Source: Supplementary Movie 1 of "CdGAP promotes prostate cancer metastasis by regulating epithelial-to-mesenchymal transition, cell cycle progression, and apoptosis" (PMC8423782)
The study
CdGAP (ARHGAP31) is a GTPase-activating protein that switches off Rac1 and Cdc42. The authors lower its level with shRNA in human prostate cancer lines, or overexpress it, and test what it does in cell movement, invasion, growth and tumours.

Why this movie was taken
It is the control for a wound-healing assay. PC-3 cells (human, castration-resistant prostate cancer) carrying a control shRNA (shControl) were grown on poly-D-lysine in a 96-well plate, scratched with a WoundMaker tool and imaged in an IncuCyte S3. A companion movie shows CdGAP-knockdown PC-3 cells. Single panel, transmitted-light view, no fluorescent marker described. The blue overlay and yellow line are not explained in the paper; they are probably the software's mask of the initial scratch and its current wound edge. Images were taken every 3 h for 27 h; the clock is printed at lower right. Scale bar 600 µm; field 1.46 x 1.97 mm.

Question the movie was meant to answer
What do control PC-3 cells do at and around a scratch over 27 h, as a reference for the knockdown cells?

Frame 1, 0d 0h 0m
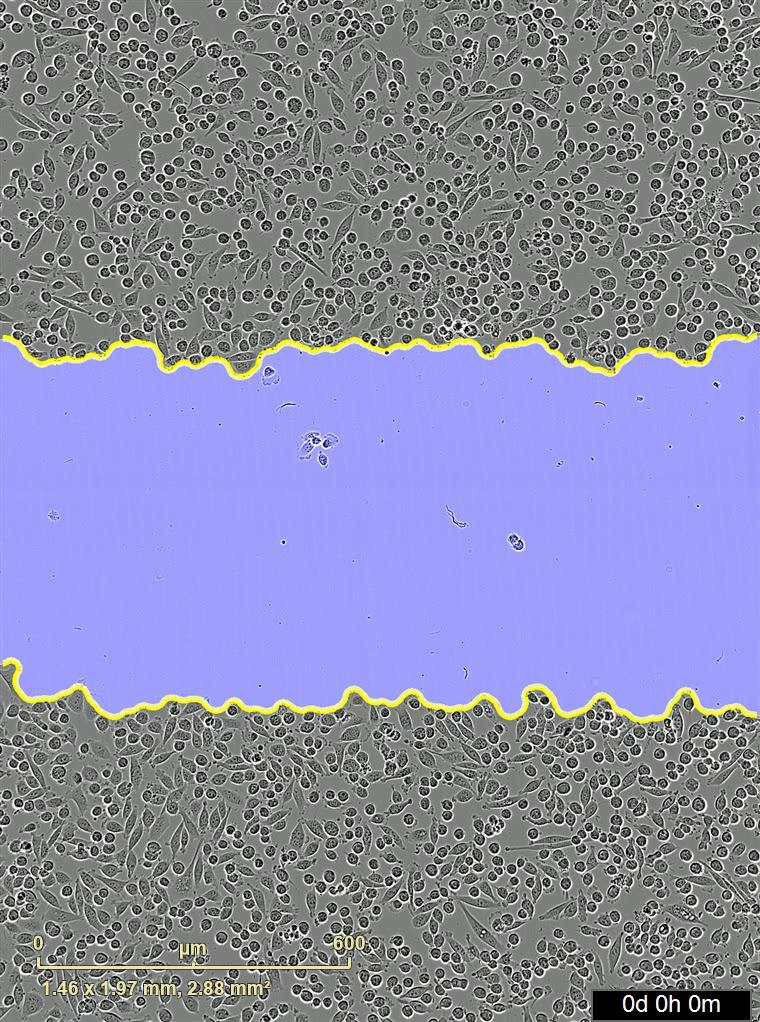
PC-3 cells migrate by cycling Rac1 and Cdc42 on and off. In their active forms, these GTPases drive actin-based lamellipodia and filopodia at the cell front, and GAPs such as CdGAP switch them off, so protrusions can turn over and polarity can be adjusted. These shControl cells should keep their normal CdGAP level, and the scratch gives them free space to enter, setting the baseline for the knockdown. Gap closure can combine migration, spreading and proliferation, so it is not a pure readout of motility. Poly-D-lysine holds cells by charge; integrin-based traction probably relies on matrix proteins from serum or the cells themselves.

The cells have just been wounded and have not yet organised a visible response. The cell-free gap is about 650–700 µm wide, and its margins show no obvious row of cells extending into it. On both sides the population is dense but incompletely joined, with spindle-shaped cells among many compact, round ones and bare substrate between them, which suggests weak cohesion. The round cells are too numerous to be mostly mitotic; many are probably poorly spread. A few cells were left inside the gap, some with thin, ruffled margins, so they are attached and may later contribute to filling it.

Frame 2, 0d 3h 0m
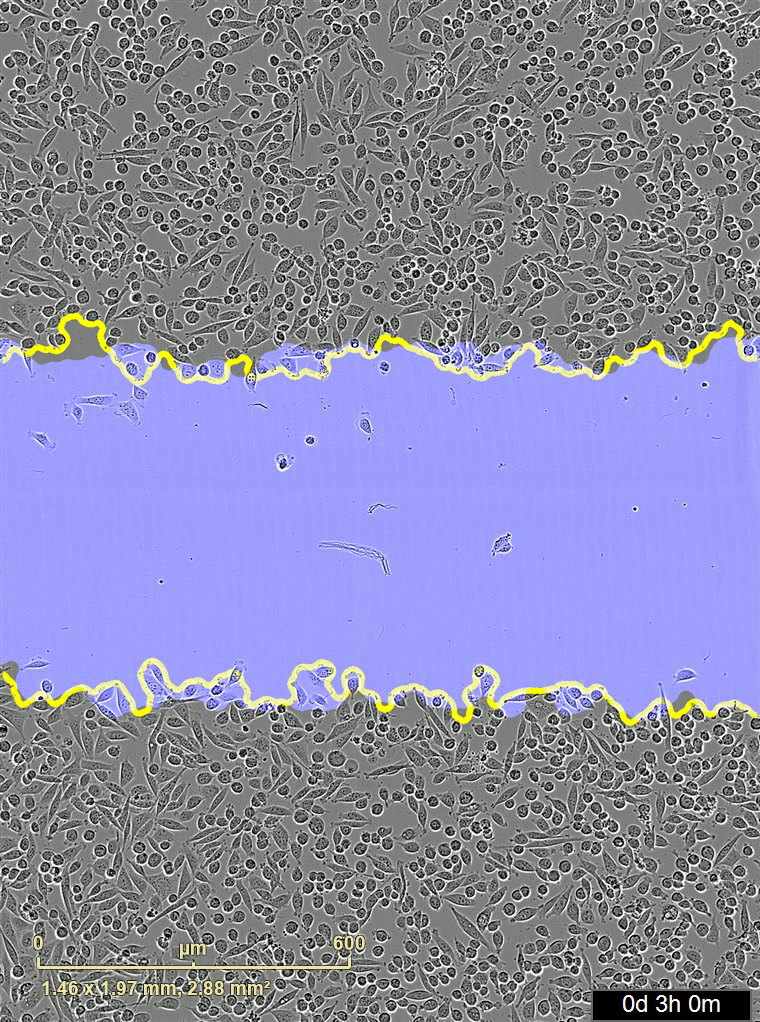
The margin cells have broken symmetry and started crawling into the free space, as individuals and small groups rather than as a sheet. Along both edges, spread or elongated cells now lie up to about 80 µm inside the original scratch, some with thin, ruffled fronts, while neighbouring stretches have barely advanced. Three hours is too short for proliferation to explain this, so Rac1/Cdc42-driven protrusion and new adhesion are probably responsible, although these GTPases are not imaged.

Loss of contact on one side probably biases protrusion outward. Cohesion is weak: one stretch of edge has retreated, and several isolated, spread cells now lie in the gap opposite it. They probably left that margin, although reattachment of loosened cells is possible. Mean edge position would therefore understate their movement.

The cluster left in the gap is no longer there as a group, with separate cells nearby, and another leftover pair has become a flatter, ruffled patch. More cells behind the edges look elongated, supporting the idea that many round cells were poorly spread.

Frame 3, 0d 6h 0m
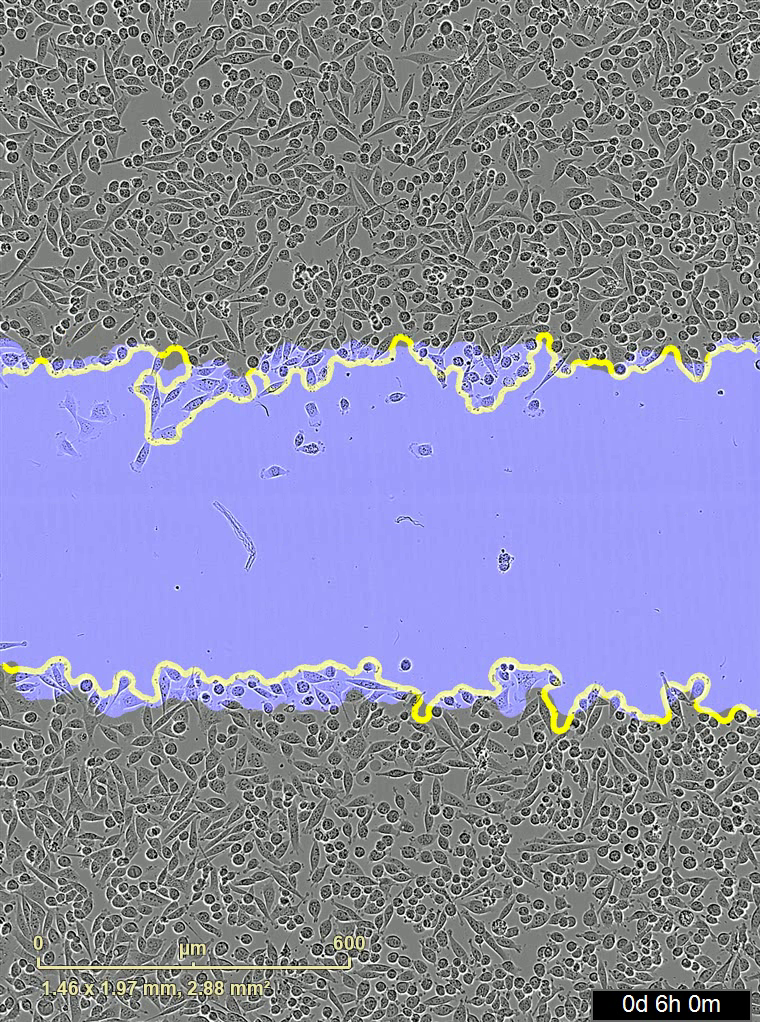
The margin cells have moved from first protrusion to sustained but uneven migration. At the upper edge, two loose groups now extend roughly 120 and 160 µm past the original scratch line, with bare substrate between their cells, so they are streams of neighbours rather than a cohesive sheet. The longer one probably came mostly from the margin itself: four spread cells still lie apart beside it, and they are probably four of those already detached at 3 h. Along much of the opposite edge, spindle-shaped cells form a shallower fringe, while nearby stretches lag.

More single cells lie ahead of the upper edge, some about 200 µm into the gap. That depth is not all migration: the cluster left by the scratch was already about 175–215 µm from this edge at 0 h, and several of the deepest cells lie near its old place, so they are probably its dispersed members. One cell has a ruffled fan facing open substrate, consistent with localised Rac1-driven protrusion, but others ruffle sideways, suggesting only loose directional bias. The upper stretch that had retreated has refilled, so that loss was temporary.

The leftover patch in mid-gap has contracted into a compact clump, so its spreading was not maintained.

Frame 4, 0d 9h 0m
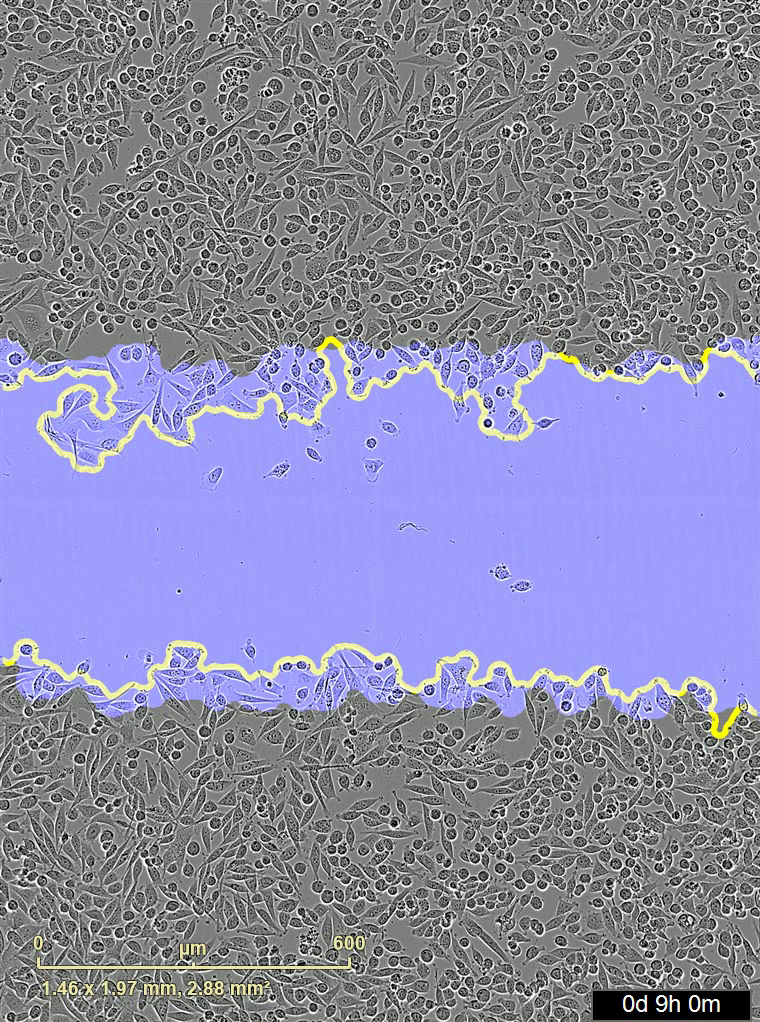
The control cells are now consolidating: followers move in behind the first streams, so the invaded zone fills out while the deepest tips gain little. On the upper side, the longer stream's tip has moved only about 20 µm, but more spread and spindle-shaped cells occupy the space behind and beside it. A new lobe about 200 µm deep there is mostly cells that were already isolated ahead of the edge, now linked with newcomers; its sudden appearance is not fast crawling. The shorter stream has gained about 50 µm, while one stretch beside it has hardly moved. Across the gap, the lagging bays have largely filled, making that front more even.

The single cells ahead reach hardly deeper, about 200 µm, although their positions and shapes have changed. Several are probably dispersed members of the cluster left by the scratch, which began at about this depth. They are clearly motile but have made little net headway, which suggests weak directional persistence, so crowding from behind probably helps bias the net advance of the margins.

The mid-gap clump has separated into two cells, probably the original leftover pair, so they remain attached and able to change shape.

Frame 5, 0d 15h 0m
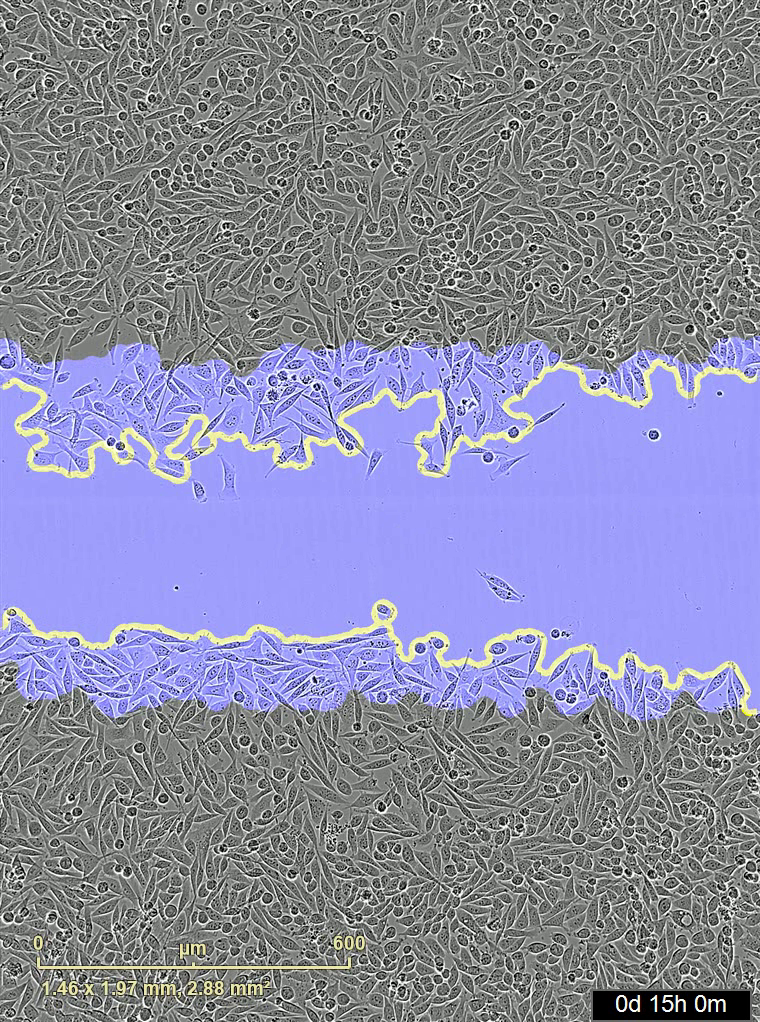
The control cells are closing the gap by broad advance and infilling, while the deepest tip stalls. Over these 6 h the lower front moves about 60 µm along much of its length. The deep upper lobe barely gains, but the bays beside it fill and the front draws level with the region where isolated cells lay. Some were probably incorporated; the few now ahead reach roughly 260 µm. Opposing fronts are about 300 µm apart at their closest, while margins at the slowest end are still about 580 µm apart.

Along part of the lower front, spindle cells lie parallel to the edge, pressed side by side. They advance without pointing into the gap, so crowding and alignment with neighbours probably contribute alongside directed protrusion. Behind both margins, fewer cells are round and almost no bare substrate remains away from the wound, so spreading is raising coverage; by 15 h divisions may add cells.

The mid-gap pair has elongated side by side but hardly travelled: firm spreading does not guarantee net migration.

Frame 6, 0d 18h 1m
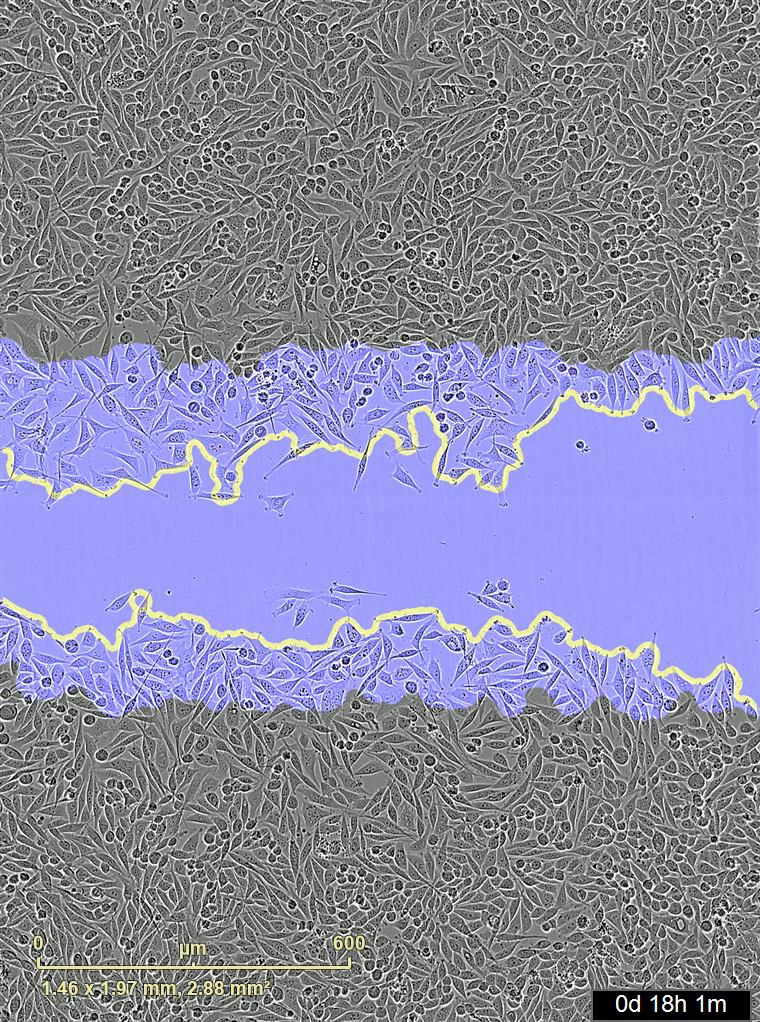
The control cells narrow the gap mainly by filling the upper bays, while cohesion fails locally at the lower front. The bay at the end of the wound nearest the deep lobe and a central bay advance roughly 70–130 µm. The first had no cells ahead of it at 15 h, so margin cells or neighbours from the flanking lobe must have moved in; the second probably gained partly by joining a spindle cell that lay at its mouth. The row of spindles lying parallel to the lower edge has loosened: about five spread cells now lie up to about 100 µm ahead of a stretch that has not advanced. Crowding alone does not explain that, since neighbours can leave individually. In other work, PC-3 cells repel one another on contact through EphA receptors and RhoA, which helps them disperse into free space (PMC4058079), so repulsion as well as weak cohesion could be acting here. Nearby, the lower front gains about 50–70 µm.

One cell ahead of the upper front has several competing protrusions, consistent with weak polarity. Paired round cells are now conspicuous in the invaded zones, one round cell there shows a bar across its middle like a metaphase plate, and the mid-gap pair is now a cluster of about four with rounded members, so divisions are very probably adding cells.

The closest fronts are about 200–240 µm apart.

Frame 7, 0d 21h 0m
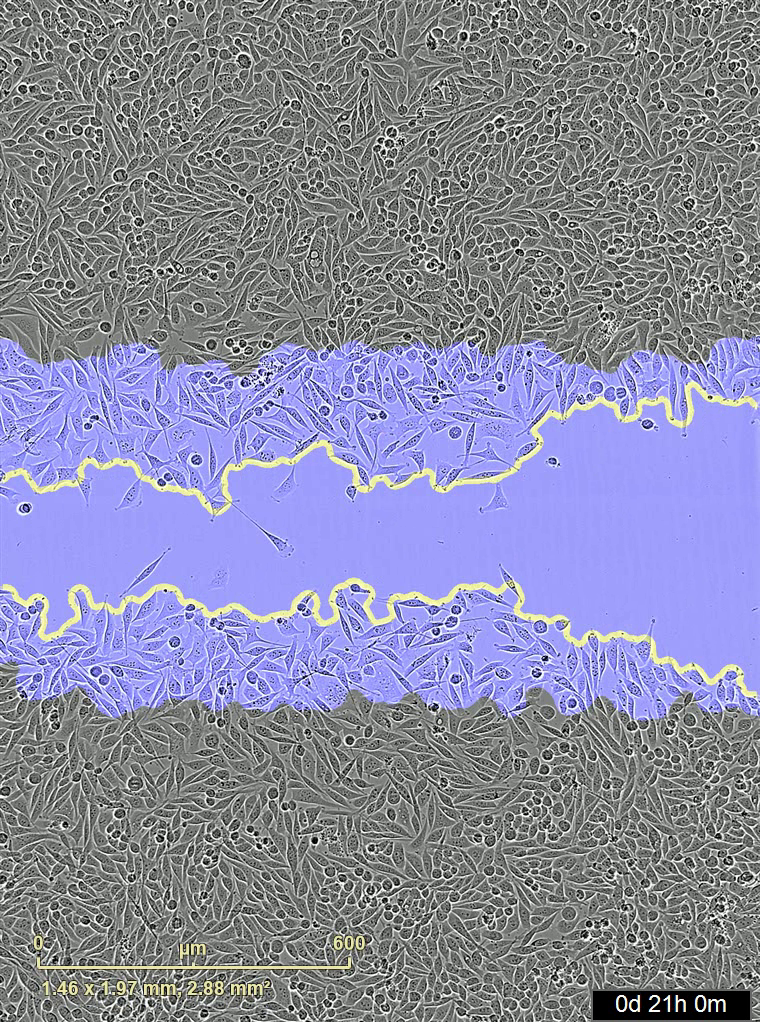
The lower population now contributes most of the net closure, while the upper front rearranges with little overall gain. Much of the lower front moves about 30–80 µm, partly by catching up with cells ahead: most of the five that had left are probably now within it, and it has reached the former mid-gap cluster. Separation can therefore be temporary, with followers restoring contact. The upper cells fill a remaining bay, but nearby stretches stall or retreat, with some spread cells left just beyond them.

One cell is now strongly polarised, with a ruffled fan facing the gap and a tail over 100 µm long reaching back to the upper front. It may be the earlier multipolar cell, but 3 h sampling cannot confirm that. Its front probably advances faster than its rear adhesions release, a step that usually needs RhoA–myosin contraction.

The closest fronts are about 190 µm apart, yet the widest end remains roughly 550 µm open, so closure depends strongly on local differences in advance.

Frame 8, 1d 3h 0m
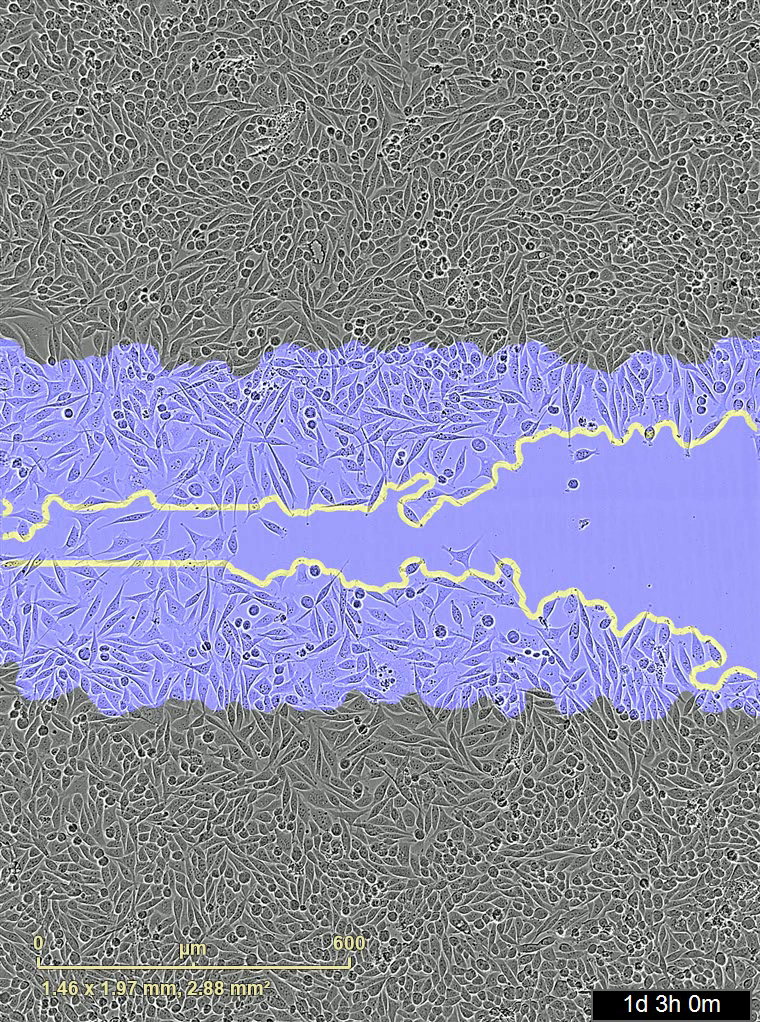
The control cells have now bridged part of the wound. Over roughly 450 µm of its length, spread and spindle cells from both sides lie across the former gap, many touching only through thin processes with bare substrate between them. Cells there are in contact, but coverage is incomplete, and the straight edge lines are probably a software failure rather than real margins. Contact probably curbs further outward protrusion, as PC-3 cells retract and turn away after touching one another in other work (PMC4058079), but that is not shown here.

Over these 6 h both fronts advance by a similar amount, about 50 µm on average. The upper front, stalled at 21 h, has resumed: its central bay filled by about 100 µm, leaving a similar distance to the lower front. A spindle cell near the long-tailed cell's former position now lacks that tail. If it is the same cell, its rear released with little net travel.

Round pairs in both invaded zones suggest divisions still contribute; a few granular clusters, one of them behind the upper front since at least 15 h, may be dying cells. The widest end remains about 490 µm open. The control baseline is thus substantial but incomplete, uneven closure by loosely connected cells.

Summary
PC-3 cells migrate by cycling Rac1 and Cdc42, which drive actin protrusion, while GAPs such as CdGAP switch them off; none of this is imaged here. At 0 h, wounding left a gap of about 670 µm on average between dense, loosely joined cells, many of them round. By 3 h, margin cells were crawling in singly and in small groups, and by 6 h the foremost streams had gone about 120–160 µm. Isolated cells lay up to about 200 µm deep, but several were probably left there by the scratch. From 9 to 15 h, followers filled in behind the streams and isolated cells probably joined the fronts, while cells across the field became more spread; the mean gap was about 430 µm at 15 h. At 18 h, several cells lay ahead of the lower front; by 21 h that front had caught up with most of them. Round pairs, conspicuous from 18 h, and a cell with a metaphase-like bar suggest divisions. By 27 h, cells loosely bridged about 450 µm of the wound's length and the mean gap was about 200 µm or less, but its widest end was still about 490 µm open. Migration, spreading and probably proliferation all contributed.

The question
The movie answers this partly. It shows clearly that control PC-3 cells enter the scratch within hours as loosely connected individuals and streams (3 and 6 h), fill in behind the pioneers (9–15 h), and close the wound substantially but unevenly by 27 h. Away from the scratch, cells spread and cover more substrate (compare 0 and 15 h). It cannot separate migration from spreading and division, because there is no nuclear label and sampling every 3–6 h breaks most single-cell tracks. The software edge also fails where the fronts meet at 27 h. It is one field. In the companion knockdown movie the mean gap falls only from about 690 to 380 µm, but those cells start sparser, so this one pair cannot assign the difference to CdGAP.

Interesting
First, cells far from the wound also changed from round to spread by 15 h, and bare substrate there almost vanished. Bare substrate also disappears in the knockdown movie, so the filling-in is not special to the control. They may have still been recovering from plating, so part of the closure could be spreading. I am sure of the change, less of the cause. Longer attachment before scratching, unwounded wells and measurements of cell area would test it.

Second, both margins lagged at the same end of the wound, already by 9 h and clearly from 15 h. Fewer early pioneers, lower local motility or uneven matrix are possible. The asymmetry is clear but its cause is a guess. Replicate fields, uniform matrix coating and tracking of labelled nuclei would help.

Third, cells ahead of the front were later reached by it, as at 18–21 h. Weak cohesion, or the EphA-driven contact repulsion known in PC-3 cells (PMC4058079), may let pioneers leave, and followers rejoin them, making edge position jump without fast crawling. I am fairly confident of the pattern, but not of individual identities. Imaging every 5–10 min with sparse labels, plus altered cadherin or EphA levels, would test it.

